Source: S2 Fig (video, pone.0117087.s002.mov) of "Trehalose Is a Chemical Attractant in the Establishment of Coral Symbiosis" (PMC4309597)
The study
The authors ask whether the symbiotic dinoflagellate Symbiodinium releases sugars that larvae of the mushroom coral Fungia scutaria can sense. They measure released sugars and sugar-splitting enzymes, and test larval behaviour.

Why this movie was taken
It is one run of the behaviour test. Larvae (Day 3 in these tests, without symbionts; 100 to 500 per run) were put in seawater at the base of a Y-shaped chamber cut from electrical tape on a glass slide, about 600 µm deep. Then 0.5 µl of 0.1 M trehalose was added at the end of the upper arm and 0.5 µl of filtered seawater at the end of the lower arm. According to the methods, both solutions contained methylene blue to show the solute front. The two arms are at the left and the stem at the right; the small dark dots are presumably the larvae. Single view, no labels. The caption says it shows the last 10 s of a 3 min run (300 frames). No scale bar or clock.

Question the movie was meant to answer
How are the larvae distributed between the two arms, and how do they move in each?

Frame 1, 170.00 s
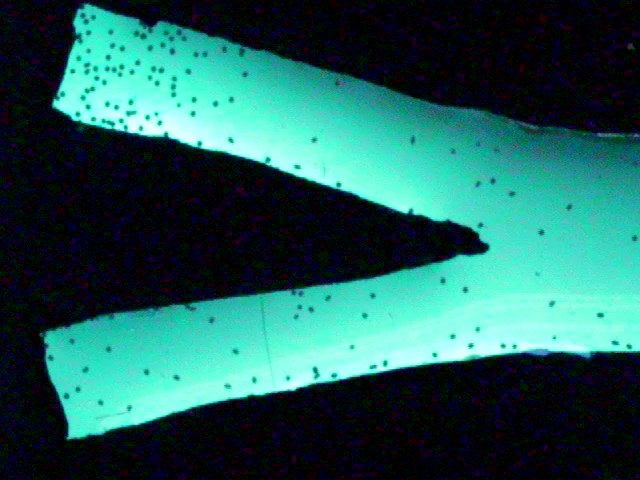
The swimmers are planula larvae of *Fungia scutaria*, small animals that, as known from other work, are driven by cilia covering their outer cell layer. At three days they have a well-developed mouth and pharynx (PMC6200823). These larvae lack symbionts: the species takes *Symbiodinium* from the water into its gut-lining cells, mostly through the mouth, although uptake before the mouth forms has also been reported (PMC4726165). Sensing a sugar leaking from the algae could therefore help a larva find or accept a partner. The test asks whether trehalose alone changes where larvae go and how they swim, with seawater in the other arm as the alternative.

By 170 s the population is already strongly uneven. Roughly 70 to 80 larvae crowd the closed end of the trehalose arm, where the sugar was added, and thin out sharply toward the fork. About half as many are spread along the seawater arm without a comparable cluster at its tip, and others remain around the junction and stem.

This pattern could come from larvae steering up a gradient, or from larvae arriving by chance and then slowing or turning more in sugar. A still frame cannot separate these. No dye front is distinguishable, so the extent of the trehalose is unknown; diffusion alone should carry it well under a millimetre in three minutes.

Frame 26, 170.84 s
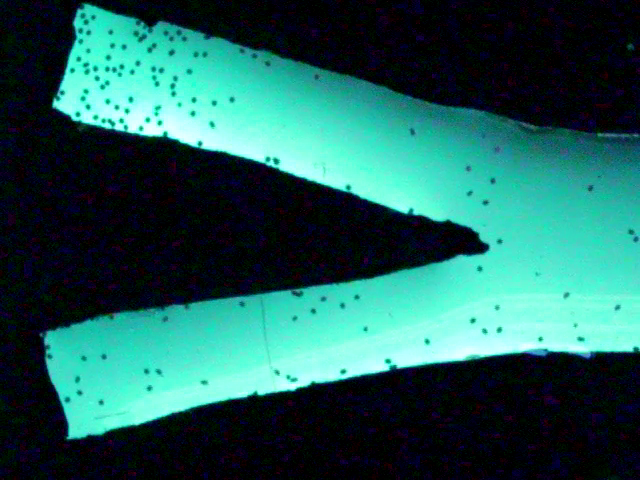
The larvae in the trehalose tip have largely stopped travelling, while those elsewhere keep swimming. Over 0.84 s most of the clustered larvae, including close neighbours, hold position to within about a body length. A few do not: one swims about four body lengths forkward through the resting animals, so not every larva in this part of the arm is arrested. In the seawater arm some larvae also rest, but many glide several body lengths on smooth paths in differing directions. One larva at the junction crosses about seven body lengths toward the fork, so larvae in the same chamber are able to swim.

This favours retention as at least part of the cause of the cluster, although no larva is yet seen to arrive and stop. Larvae in the shaft of the trehalose arm move both toward and away from the tip, so this interval shows no consistent steering up a gradient.

Probably a sugar-sensitive pathway slows or reorganises ciliary beating, as a feeding-type response might, though the cilia are not resolved. Sticking to the glass or an osmotic effect of concentrated trehalose could also arrest larvae, and seawater does not control for osmolarity.

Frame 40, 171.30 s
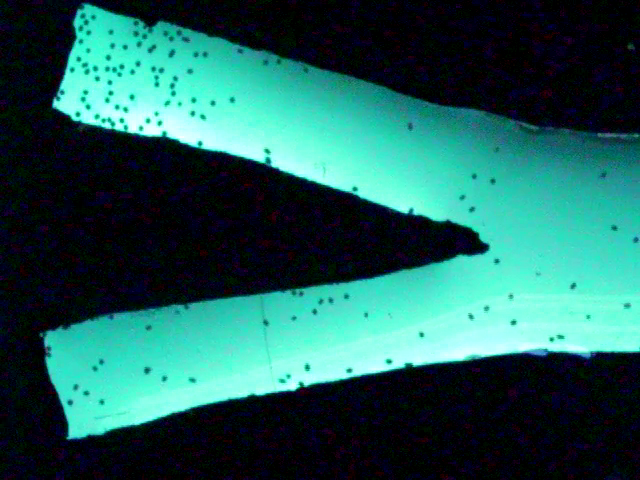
The contrast between arms holds: most larvae in the trehalose tip remain arrested while seawater larvae swim independently. Over 0.46 s nearly all the clustered larvae keep their places. Near the seawater tip, one larva glides about two body lengths to meet a resting neighbour, a second passes them heading toward the fork, and a third heads toward the tip. Such opposed paths around a stationary larva mean each animal is propelling itself, presumably by cilia, rather than drifting in a common current.

Resting is therefore not unique to sugar; trehalose probably makes it more frequent or longer-lasting. The trehalose cluster is also being joined: along the outer wall one larva swims nearly four body lengths tipward among animals that stay still, and at the fork-side edge another moves inward about two. Larvae farther along that arm still move both ways, so steering remains unsupported, and nothing here separates sugar sensing from osmotic arrest or sticking.

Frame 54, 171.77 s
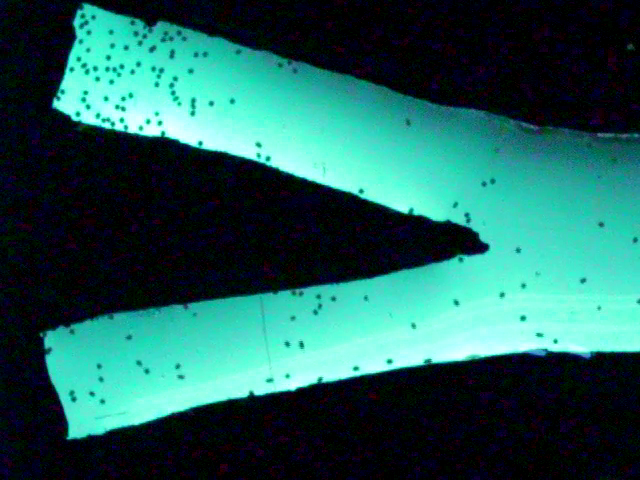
A larva is swimming into the trehalose cluster at nearly normal speed, so entering the zone of arrested animals does not stop a swimmer at once. It covers between three and four body lengths tipward along the outer side in 0.47 s, passing resting larvae closely. Most others deep in the trehalose tip keep their places, and at the cluster's fork-side edge a few shift by one or two body lengths. Arrest that builds up over seconds, or that is stronger deeper in, would fit, though the dye gives no visible front to test this.

An encounter in the seawater arm shows that contact does not hold larvae there. The pair that had met near the seawater tip separates within about half a second, ending about two body lengths apart with one still in place. A neighbour swims more than three body lengths toward the tip, and mid-arm another covers about five toward the fork.

In the trehalose shaft, two larvae leave a wall-side group toward the tip, while others along the opposite wall move both ways. Retention remains better supported than steering; its cause, sensory or osmotic, stays open.

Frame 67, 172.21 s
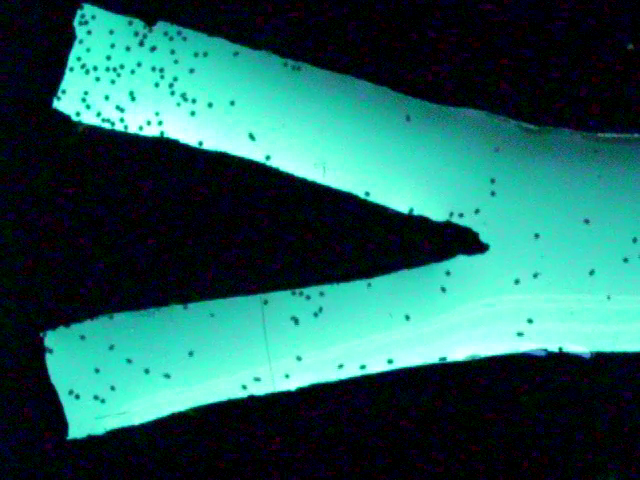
The larva that entered the trehalose cluster keeps swimming deep among arrested neighbours, so position in the sugar end does not by itself fix whether an animal moves. It covers nearly four body lengths tipward in 0.44 s, about eight per second, as fast as many seawater larvae. Most of its neighbours hold their places, and a few others drift one or two body lengths. If trehalose suppresses ciliary propulsion, the effect probably needs time after arrival; individual differences in sensitivity could also explain it.

Larvae at the fork swim just as readily away from the trehalose arm as toward it. One moves from beside the tape divider about three body lengths into the seawater arm, and another nearly four toward the stem. Along the outer wall of the seawater arm, two larvae glide toward the tip while another moves about four body lengths toward the fork. Travel in opposite directions along one wall again points to self-propulsion, not flow.

In the trehalose shaft, two of three larvae by the inner wall advance up to about two body lengths tipward, while of a trio by the outer wall two swim forkward and one tipward. Entry still looks undirected. Taste-like sensing and osmotic arrest remain equally possible.

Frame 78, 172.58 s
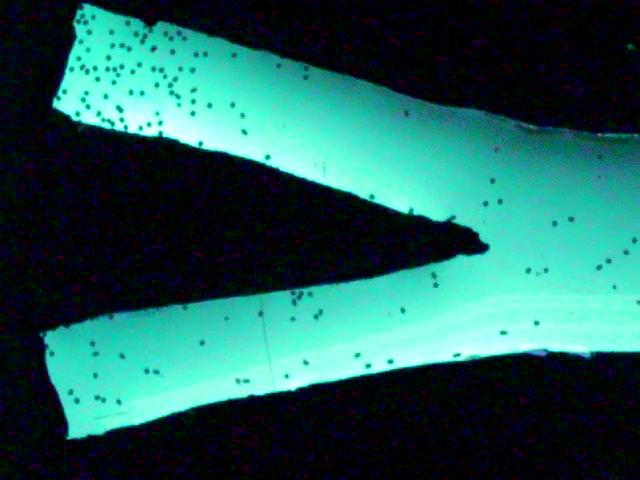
Seawater larvae keep swimming and meeting one another, so close grouping is not unique to sugar; persistence is the better sign of retention. In 0.37 s, one larva near the seawater tip swims about two body lengths to a nearly stationary neighbour. Two others converge just beyond them, and mid-arm several larvae draw together beside a few resting near the inner wall. An earlier pair in this arm came apart within half a second, so such groups are probably chance encounters.

In the trehalose shaft the trio by the outer wall spreads apart, one tipward and two toward or across the arm, while a larva by the inner wall swims about three body lengths across, leaving its companion. Near the fork, two larvae head in opposite directions, about three body lengths each. The shaft therefore still gives no sign of consistent steering.

Most larvae in the trehalose tip stay put, suggesting locally suppressed ciliary propulsion, by sensing or osmotic stress. The newcomer on the outer side is an exception: it swims about three body lengths farther tipward, and has now spent more than a second among arrested animals without stopping.

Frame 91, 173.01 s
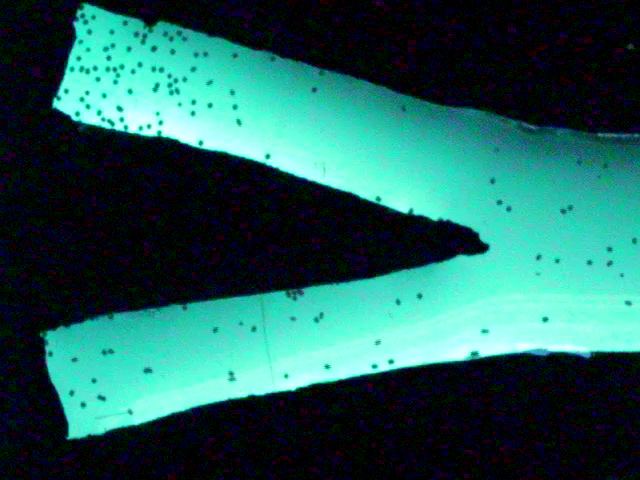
Contacts between seawater larvae dissolve as readily as they form, which supports the earlier reading of chance encounters. In 0.43 s the pair near the seawater tip splits: one larva swims about four body lengths tipward, while the other heads toward the fork and meets a third larva approaching it. Their partners change but swimming continues, so mutual attachment is unlikely to explain the trehalose cluster. Along the outer wall of this arm, larvae still pass in opposite directions.

Most larvae deep in the trehalose tip hold their places, while the newcomer there covers about three more body lengths and slows at the end. In the other direction, a larva that was in the middle of the cluster at the start of the clip swims about three body lengths forkward past its edge. Retention is therefore leaky, which weakens sticking as a general explanation, although that larva was never seen at rest.

Just outside the cluster, two larvae from the inner wall cross the arm and tipward by about two and four body lengths. In the outer shaft, one of two neighbours swims forkward while the other crosses the arm, so headings remain mixed.

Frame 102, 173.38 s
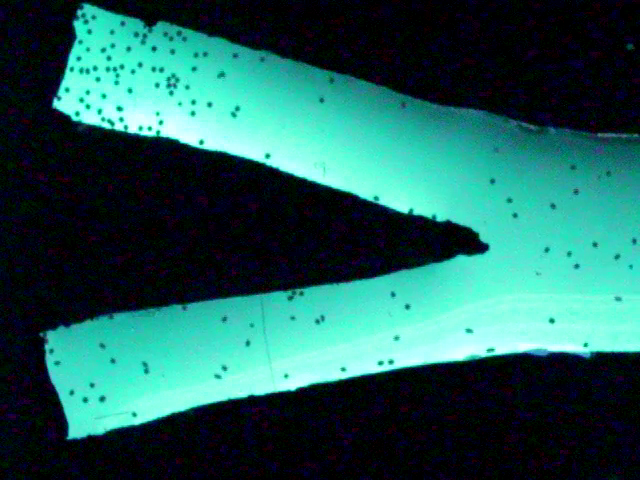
The larva that swam into the trehalose cluster along the outer side is now at rest, the first arrival seen to be arrested. It stops deep in the tip beside resting larvae, after about two seconds of swimming among them. That delay fits suppression of ciliary propulsion that builds up after exposure, though a chance stop cannot be ruled out from one animal.

Larvae at the fork-side edge of the cluster are still swimming and meeting one another, so arrest there is partial. In 0.37 s two larvae close on each other from opposite sides, one moving about two body lengths toward the fork and the other about three toward the tip. Nearby, four or five neighbours draw into a tighter group by about a body length.

Farther along that arm, one larva swims about two body lengths tipward while two others move a similar distance forkward, so steering remains unsupported.

In the seawater arm, two larvae that met near the tip slide past each other and separate to about three body lengths. Another crosses a similar distance to the tip wall, and larvae along the outer wall move both ways. Seawater encounters thus remain mostly brief. Whether sensing or osmotic stress slows the clustered larvae is unresolved.

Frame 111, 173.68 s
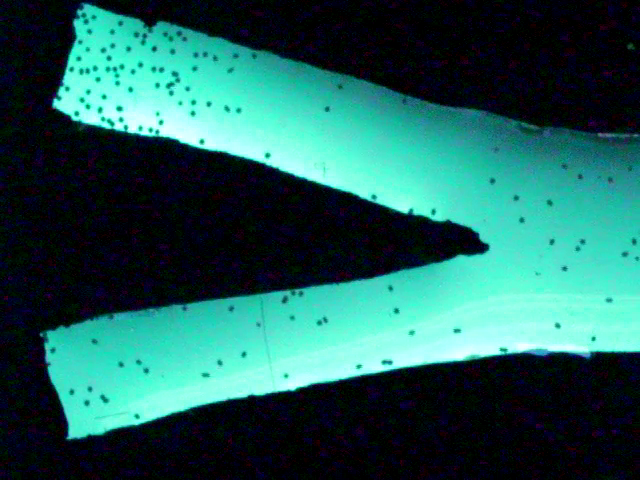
Larvae at the fork-side edge of the trehalose cluster can leave one another as they do in seawater, so contact alone probably does not hold them. In 0.30 s the two that had just met separate, one moving about three body lengths toward the outer wall and the other about two forkward. A second pair opens slightly, to roughly two body lengths, while most larvae deeper in the tip stay put. This again fits ciliary propulsion being suppressed mainly deep in the arm, by sensing or osmotic stress.

Farther along, one larva moves tipward while two head forkward, so steering is still unsupported.

In the seawater arm, the fastest larvae cover about three body lengths, roughly ten per second, and travel both ways. One member of a close pair near the tip moves off while its partner rests. A few larvae by the inner wall mid-arm remain nearly in place, however, so what sets the trehalose tip apart is the proportion resting, not resting itself.

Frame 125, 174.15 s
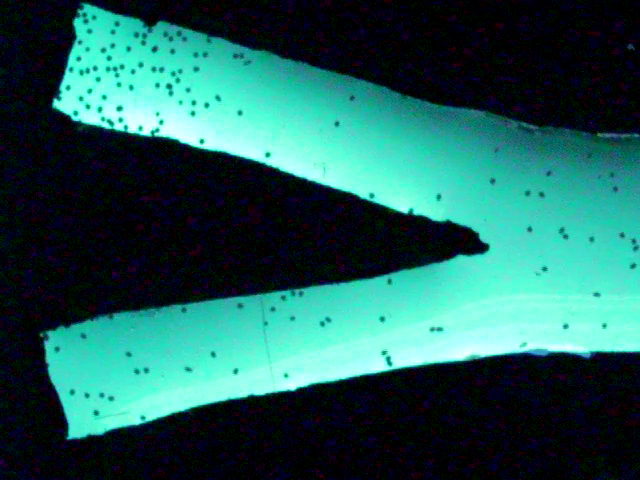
Seawater larvae swim or rest as individuals, so the trehalose cluster probably reflects a sugar-dependent shift toward resting rather than a behaviour unique to sugar. Near the seawater tip, one larva swims about three body lengths forkward to a neighbour that does not move, while another passes it going about two body lengths tipward. All three share nearly the same water, so local conditions alone do not explain the one at rest. Farther along, two larvae converge from opposite directions, covering about three body lengths each in 0.47 s.

Most larvae deep in the trehalose tip keep their places. At the fork-side edge a pair separates as one swims about two body lengths tipward. Near the outer wall, one larva swims about two body lengths tipward to a resting neighbour and another reaches the wall moving inward, while a larva that came from the cluster heads forkward past them. The two larvae in open water farther down that arm both swim about three body lengths forkward, with no sign of attraction at that distance, although the sugar may not have reached them. Sensory and osmotic arrest remain indistinguishable.

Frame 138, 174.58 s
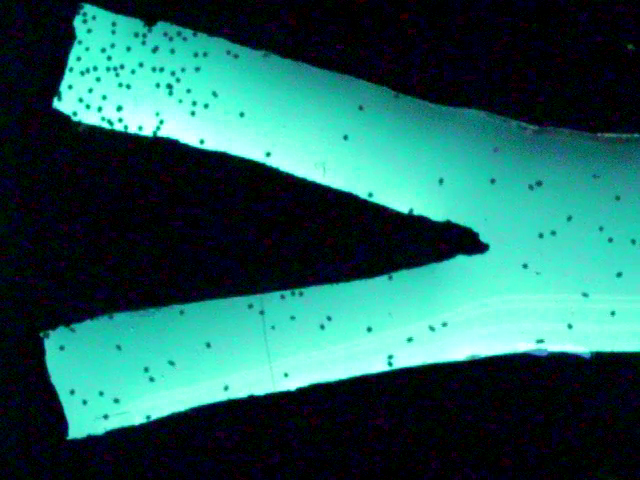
Traffic at the edge of the trehalose cluster runs both ways: larvae still swim in, and one that came from within it swims away. Along the outer wall, one larva glides about two and a half body lengths deeper into the cluster. Nearer the fork, another reaches a resting neighbour and continues tipward by over a body length, while the larva that had been mid-cluster at the start heads forkward by about three. Passing a resting larva without stopping again argues against contact as the cause of arrest. Deeper in the tip most larvae stay in place.

The two larvae in open water in the shaft keep swimming away from the sugar end, about two to three body lengths each. Holding the same heading over two intervals, nearly a second, shows that normal propulsion continues there, with no turn that would suggest attraction. Suppression of ciliary propulsion near the sugar, by sensing or osmotic stress, still fits.

In the seawater arm, two larvae by the inner wall approach from opposite directions, while a small group beside them stays at rest. Seawater rest can therefore last too, but in fewer larvae. At the junction, one close pair splits as other larvae draw together, so encounters there remain fleeting.

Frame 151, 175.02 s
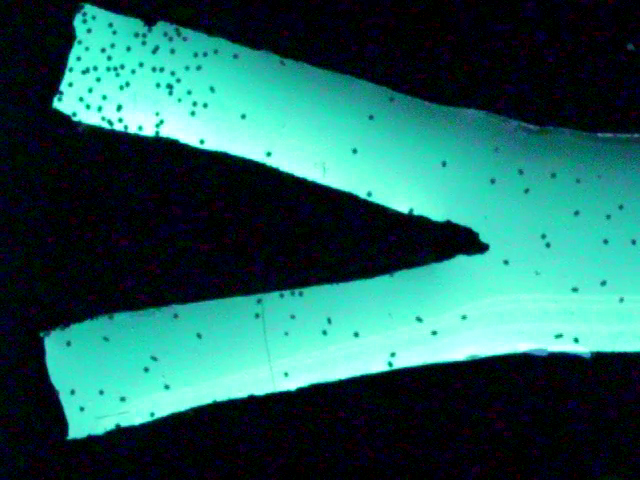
Seawater larvae meet without stopping, so encounters alone still do not produce arrest. In mid-arm, two larvae swimming in opposite directions pass close by and separate within 0.44 s. Nearer the tip, one larva glides about three body lengths to a neighbour that stays at rest, while another leaves that neighbour's vicinity in the opposite direction. Rest therefore still looks like an individual state, presumably altered ciliary beating, which trehalose probably makes more common.

In the trehalose shaft, the two open-water larvae hold their forkward course for a third interval, still without turning back toward the sugar, while several larvae along the inner wall stay put.

Deep in the tip most larvae remain in place, yet two animals are moving in along the outer wall. One swims about three body lengths farther tipward between resting larvae, and the other, having passed a neighbour that rests, covers about two toward the cluster. Recruitment is therefore visible, not just plausible. Both keep swimming after reaching the zone where others are still, which suggests that arrest takes time to set in. Sensing and osmotic arrest remain unseparated.

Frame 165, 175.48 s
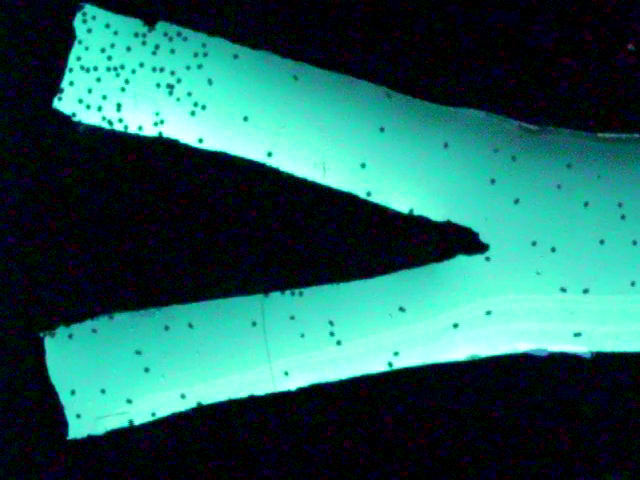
The trehalose cluster is visibly gaining larvae along its outer wall. One swims about four body lengths tipward through the resting animals at nearly normal speed, and a second follows by just over two into the cluster's edge. Most larvae around them hardly move, so the newcomers share the place but not yet the state of their neighbours. Suppressed ciliary propulsion that develops over seconds would explain this; individual differences in sensitivity could too.

The shaft still shows no common heading. The two open-water larvae hold their forkward course for a fourth interval, about three body lengths each, the larva that came from the cluster follows the same way, and another crosses the arm near the fork. Several other shaft larvae rest.

In the seawater arm, the resting larva near the tip stays put as its visitor swims off tipward. Nearby, two larvae cross the arm in opposite directions, nearly level with each other by the end, while three by the inner wall remain at rest. Trehalose therefore still appears to raise the share of larvae at rest, by sensing or osmotic stress.

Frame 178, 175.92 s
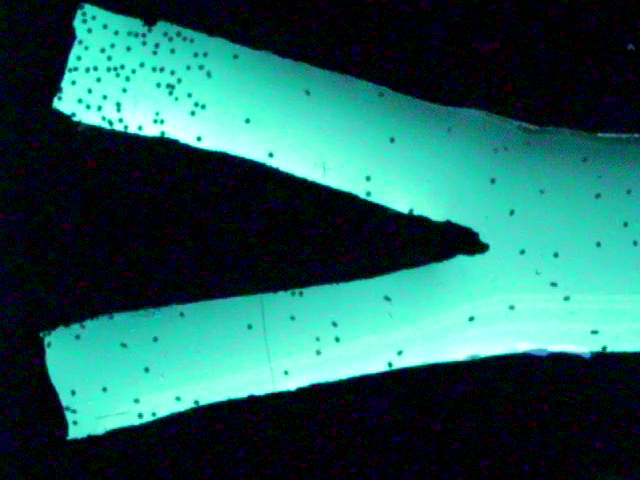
A newcomer is crossing the trehalose cluster while nearly all its neighbours stay arrested, so arrest probably depends on how long a larva has been in sugar, or on the individual, as well as on place. It swims about four body lengths tipward in 0.44 s just inside the outer wall, and a slower one behind it covers just over two at the edge. The cluster is thus still recruiting. Nearly all others deep in the tip hold position, and several isolated shaft larvae also stay put.

Swimmers in the shaft keep moving forkward. The two open-water larvae continue away from the sugar for a fifth interval, though one now veers toward a resting larva by the inner wall. The swimmer that came from the cluster goes another three body lengths the same way.

Seawater larvae remain mostly active. Mid-arm, two approach from opposite directions at roughly three to four body lengths per 0.44 s, while neighbours hardly move. Three near the tip swim tipward or toward the inner wall, so heading for a closed end occurs without sugar; what is missing there is widespread arrest. Tipward entry alone is therefore weak evidence for attraction, and suppressed ciliary propulsion, sensory or osmotic, still fits best.

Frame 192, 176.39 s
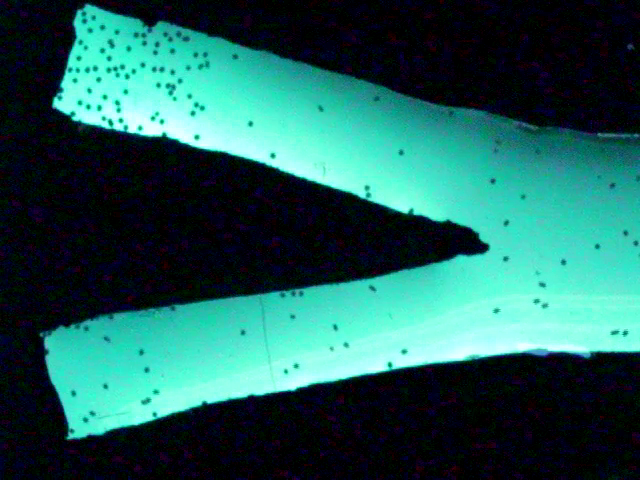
Larvae in the seawater tip arrive, meet and leave again, so reaching a closed end does not by itself stop them. Three swim tipward by about three body lengths, while a close pair leaves the end wall together, travelling a similar distance into open water. Their half-second shared course fits loose contact or chance, not clumping that immobilises them. Two others converge beside a larva that stays at rest, again suggesting that resting is set individually.

In the trehalose tip nearly all larvae hold position, but the newcomer leaves the outer wall and swims another three to four body lengths deeper among them. It has now moved through the cluster for more than two seconds, and the slower larva behind it has advanced about one body length. Arrest, if sugar causes it, is therefore not immediate.

In the shaft, two swimmers continue forkward by two to three body lengths, and the one that had veered now closes on the resting larva by the inner wall. At the junction, two larvae approach from opposite directions at eight to nine body lengths per second, so propulsion there remains strong. Local suppression of ciliary propulsion, sensory or osmotic, still explains the contrast best.

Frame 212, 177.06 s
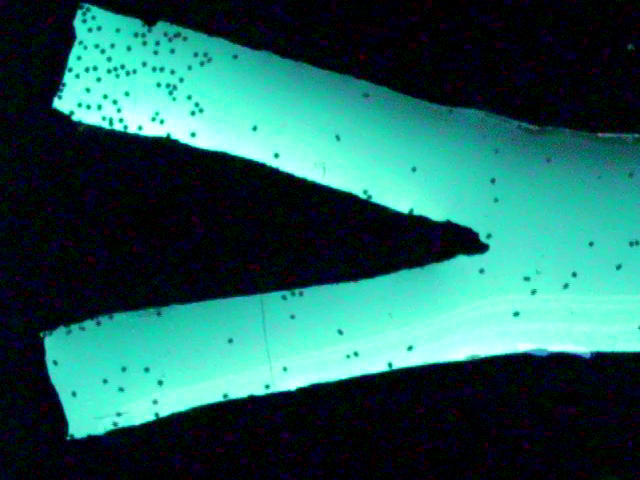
Arrest is catching up with larvae that entered the trehalose cluster. Deep in the tip the newcomer slows to about two body lengths in 0.67 s, roughly a third of its earlier speed. At the fork-side edge, another larva that had crossed from the inner wall also slows, to less than one. Most larvae around them hold still. Slowing after two to three seconds in the zone fits a response to dose or exposure time, sensory or osmotic.

In the trehalose shaft, the swimmer that veered to the inner wall now stays beside the resting larva there, but such stops occur in seawater too. Two others continue forkward by four to six body lengths, while one by the outer wall moves about two tipward.

Seawater larvae keep swimming after meeting. A loose trio near the tip breaks up: one larva swims about six body lengths tipward, another leaves in a different direction, and the third drifts to a resting neighbour. The pair that left the end wall travels another four to five body lengths together; a shared course of about a second makes pure chance less likely, yet company does not stop them.

At the junction, one larva heads toward the trehalose arm and another into the seawater arm, so entry still looks unbiased.

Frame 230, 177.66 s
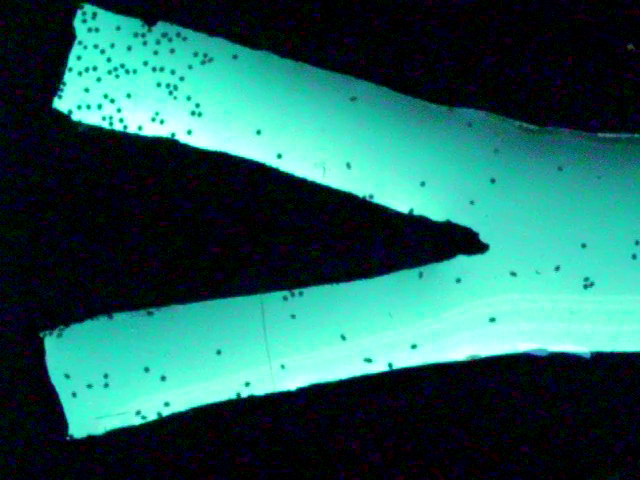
The larva that swam deep into the trehalose cluster has now stopped, moving less than a body length in 0.6 s, and so has the one that crossed to the cluster's edge. Together with the earlier arrival this makes three larvae seen to enter and then rest, direct support for retention. One slower larva still creeps tipward along the outer side. Nearly all others deep in the tip hold position.

Larvae in seawater pass a resting neighbour without stopping, so contact again fails to explain arrest. Near the tip, two swim about four to five body lengths past a third that barely moves, while another leaves the end wall. Nearby, the close pair swings round so that its members change places while travelling forkward, showing that company and propulsion can coexist.

In the shaft, the swimmer that stopped by the inner wall is still beside its neighbour. It lies far from the cluster, so concentrated sugar is an unlikely cause. Others there diverge: one by the outer wall continues tipward, the larva that came from the cluster crosses toward the inner wall, and another heads forkward. At the junction, one larva enters the trehalose arm while two head into the seawater arm. Undirected entry followed by local suppression of ciliary propulsion still fits best, whether sensory or osmotic.

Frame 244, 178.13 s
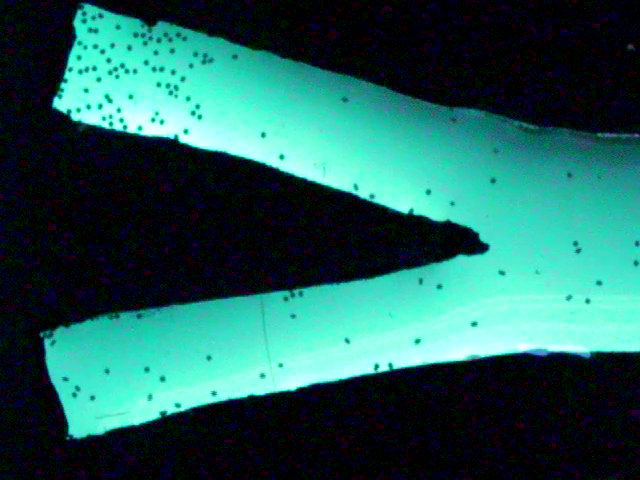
Larvae enter both arms over these 0.47 s, two from the junction side toward the trehalose tip and two into the seawater arm, each by about three body lengths. Four animals are too few for a rate, but they fit undirected entry with the contrast arising from what happens after arrival. A loose trio in the stem scatters while a new pair forms beside it.

Near the seawater tip, two larvae approach head-on, touch and separate within half a second, next to a third that stays at rest. Two more also keep resting nearby, and a small group sits in the inner corner, so walls probably detain some larvae without sugar. Even there, one shifts about two body lengths along the end wall.

Deep in the trehalose tip nearly all larvae hold position, across open water as well as along walls, and the recent arrivals stay stopped. One slow larva still glides about two body lengths tipward past resting ones near the outer wall. Wall trapping therefore cannot explain most of the arrest; locally suppressed ciliary propulsion, sensory or osmotic, fits better. In the shaft, swimmers still diverge, one continuing slowly tipward and another crossing to the inner wall.

